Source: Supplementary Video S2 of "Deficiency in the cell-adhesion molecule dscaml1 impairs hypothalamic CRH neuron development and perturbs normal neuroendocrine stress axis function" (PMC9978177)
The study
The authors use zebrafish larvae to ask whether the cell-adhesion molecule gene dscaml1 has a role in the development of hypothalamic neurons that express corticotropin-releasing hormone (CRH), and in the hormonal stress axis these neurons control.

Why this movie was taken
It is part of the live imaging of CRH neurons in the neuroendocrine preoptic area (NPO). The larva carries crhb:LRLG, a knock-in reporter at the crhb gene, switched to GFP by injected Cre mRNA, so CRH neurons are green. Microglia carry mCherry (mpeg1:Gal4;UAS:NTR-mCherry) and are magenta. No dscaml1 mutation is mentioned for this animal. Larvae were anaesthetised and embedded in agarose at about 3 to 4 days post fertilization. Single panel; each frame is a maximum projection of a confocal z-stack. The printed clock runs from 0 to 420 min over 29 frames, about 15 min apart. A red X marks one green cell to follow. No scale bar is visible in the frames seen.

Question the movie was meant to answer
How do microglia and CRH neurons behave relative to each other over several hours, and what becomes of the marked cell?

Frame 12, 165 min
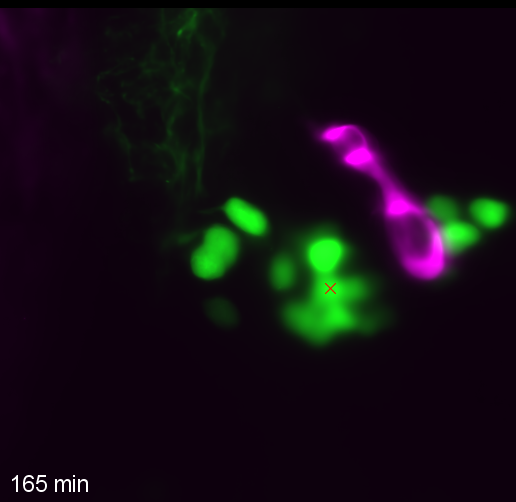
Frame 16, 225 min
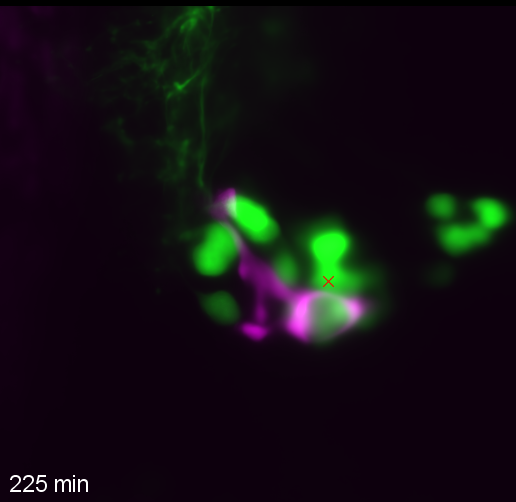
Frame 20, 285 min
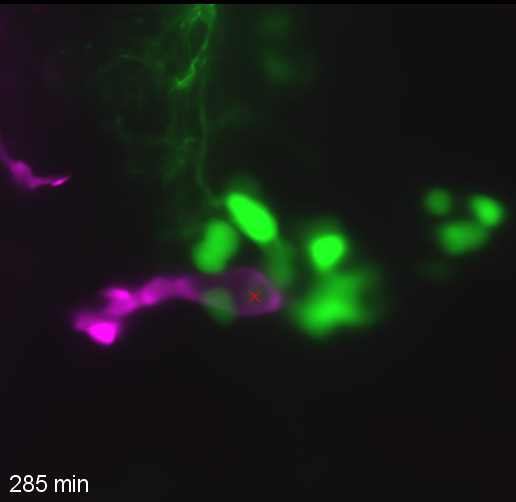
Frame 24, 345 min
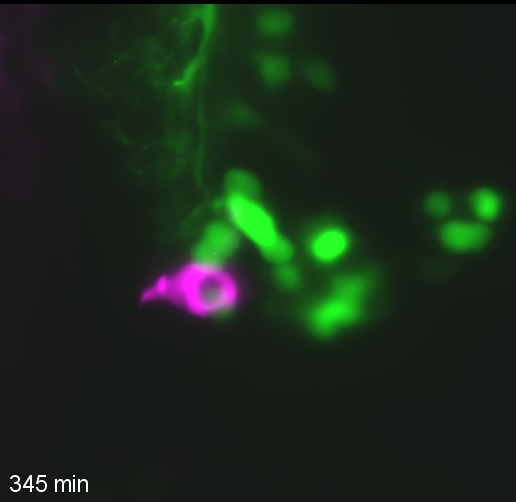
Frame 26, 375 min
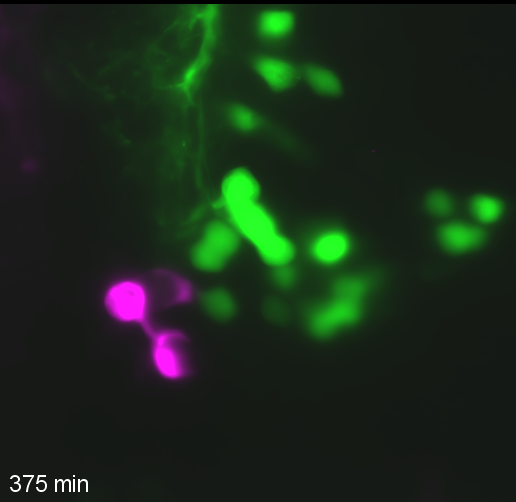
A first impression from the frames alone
The marked neuron goes from an intact, bright soma to a faint trace inside 15 minutes, with no visible fragmentation. Seen: at 255 min the marked soma is whole and at 270 min it is still bright under dense mCherry. At 285 min it is gone, and the mCherry-rimmed compartment bearing the authors' mark holds only faint GFP. Known: GFP is dimmed by low pH, and apoptotic neurons often shrink or break up before clearance. Inference: the neuron was taken whole, and its GFP was lost unusually fast, through rapid acidification or membrane rupture. The lack of fragmentation allows engulfment of a stressed or living neuron, but 15-minute sampling could hide a brief death phase.

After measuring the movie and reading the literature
Microglia swallows a neuron; its glow fades
Between two frames 15 minutes apart, one bright stress-hormone neuron leaves its place and a faint, soft-edged green patch appears inside the microglial cell, which is the engulfment the authors already show; this single event cannot tell whether the neuron was alive or that its glow was lost unusually fast.

What is missing comes first: no death marker, no pH marker, no z-stack and no finer time steps are available, so neither the state of the neuron nor the cause of dimming can be tested. The count is one event in one movie.

The event itself is real, and it is the engulfment the paper presents. The marked CRH neuron lies in a tight, blurred cluster. Its blob is distinct at 255 min and, squeezed upwards under dense mCherry, at 270 min; at 285 min it is gone, while the cell just above stays bright. At 285 min only, a faint green patch lies inside the mCherry outline: +22,000 display units in a one-frame test, against +8,000 at most in the other 26 frames tested. Microglia elsewhere read almost nothing in green, so it is not bleed-through, and no rescaling step falls there.

The claim that an intact neuron lost its GFP unusually fast is not supported. The summed patch equals about 40-50% of the loss in the marked box, a soft ratio because the soma was at the display ceiling on a halo of neighbours. The lack of fragmentation means little, as blur and 15-minute steps would hide shrinkage or small pieces. The microglia had been at the cluster for 45-60 minutes, and a large dark vacuole was there before uptake.

Some results also weaken my own reading. With gain, the patch is diffuse rather than a crisp cell. Two of the 11 other positions followed dip as the microglia passes and then recover, so displacement can mimic loss; the marked cell does not recover. The patch is not found at 300 min, where bright cells overlap.

I hold ordinary uptake of a probably dying neuron, with partial dimming, at about 70%. That is inference. Its speed is unremarkable: fly macrophages take up corpses in about 5-7 min and reach maximal acidification in about 25 min; zebrafish microglia engulf an ablated soma in 27 min on average. Uptake of a living neuron is not excluded but has no positive support; it is known from inflamed systems (abstracts only).

The source paper shows these same frames as optical sections in Fig. 5I-I'', enlarges the remnant in J-J', and reports engulfment in three of five animals. Its supplements do not touch this experiment. The only other movie has no microglial label. What remains is a rough dimming estimate in one cell, of low interest.

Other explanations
1. Displacement and blur: the marked soma is pushed or hidden, with only part of it, or another dim cell, in the microglia. About 15%. For: from 270 to 285 min the lower box gains +46,000 and the left lobe +11,000, against -22,000 in the marked box and -90,000 on the right; the left lobe and left oval dip and return. Against: the mark does not return up to frame 26, and green lies inside the rim in the authors' optical section.
2. Uptake of a stressed or living neuron (phagoptosis), about 8%. For: no shrinkage or breakup seen first. Against: the movie could not show either, and nothing indicates viability. Not excluded.
3. A dim stationary CRH cell mistaken for the remnant, about 4%. For: a dim body appears at about (272,310) from 315 min and brightens to the end, and the 285 min patch is diffuse. Against: 24 px away, and nothing is detected at either place at 300 min.
4. Membrane rupture or sudden GFP leakage, about 2%. A diffuse patch would fit leakage into the vacuole; nothing tests it.
5. Focus drift, bleaching or scaling as sole cause, about 1%: the cell just above stays bright. The slow dimming of the cluster after 345 min is likely drift or bleaching.

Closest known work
PMC9978177 (passages, Figs 5 and 6 opened): nearest; same cell, same three frames, same remnant. What is left as new is only a rough display-level estimate of the dimming in one cell.
PMC4553390 (passages opened): zebrafish spinal microglia engulf a UV-ablated neuron, complete engulfment of the soma on average 27 min; soma shrinkage and blebbing seen. Differs: induced death, 3-8 min sampling.
PMC9674339 (passages opened): zebrafish brain microglia make about 10 phagocytic attempts per hour, almost 60% successful, on Annexin-positive dying neurons. Differs: death marker present, GFP decay of cargo not followed.
PMC7612538 (passages opened): fly macrophages, uptake about 5-7 min, maximal acidification about 25 min, gradual GFP quench. Differs: fly, dedicated sensors.
PMC3481398 and PMC4336556 (search abstracts only): microglia phagocytose viable neurons under inflammatory stimulation.
Mazaheri et al. 2014 is cited by the source but did not come up and was not opened.

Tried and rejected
MCherry bleed-through as the source of the green patch: rejected. Intensity rescaling: steps at frames 17, 23, 27 only. Cluster-wide sums as a measure of one soma lost: rejected, since they swing by -78,000 at 225 min and +41,000 at 240 min. Transient search over the whole mCherry area: rejected as a detector, because it mostly finds bright neurons overlapped by the microglia; only the fixed-box test is used. 'Compact soma-sized body', my wording in the first draft: withdrawn after a check. Following the patch after 285 min: not detected at 300 min, but overlap with two bright cells means complete loss is not proven.

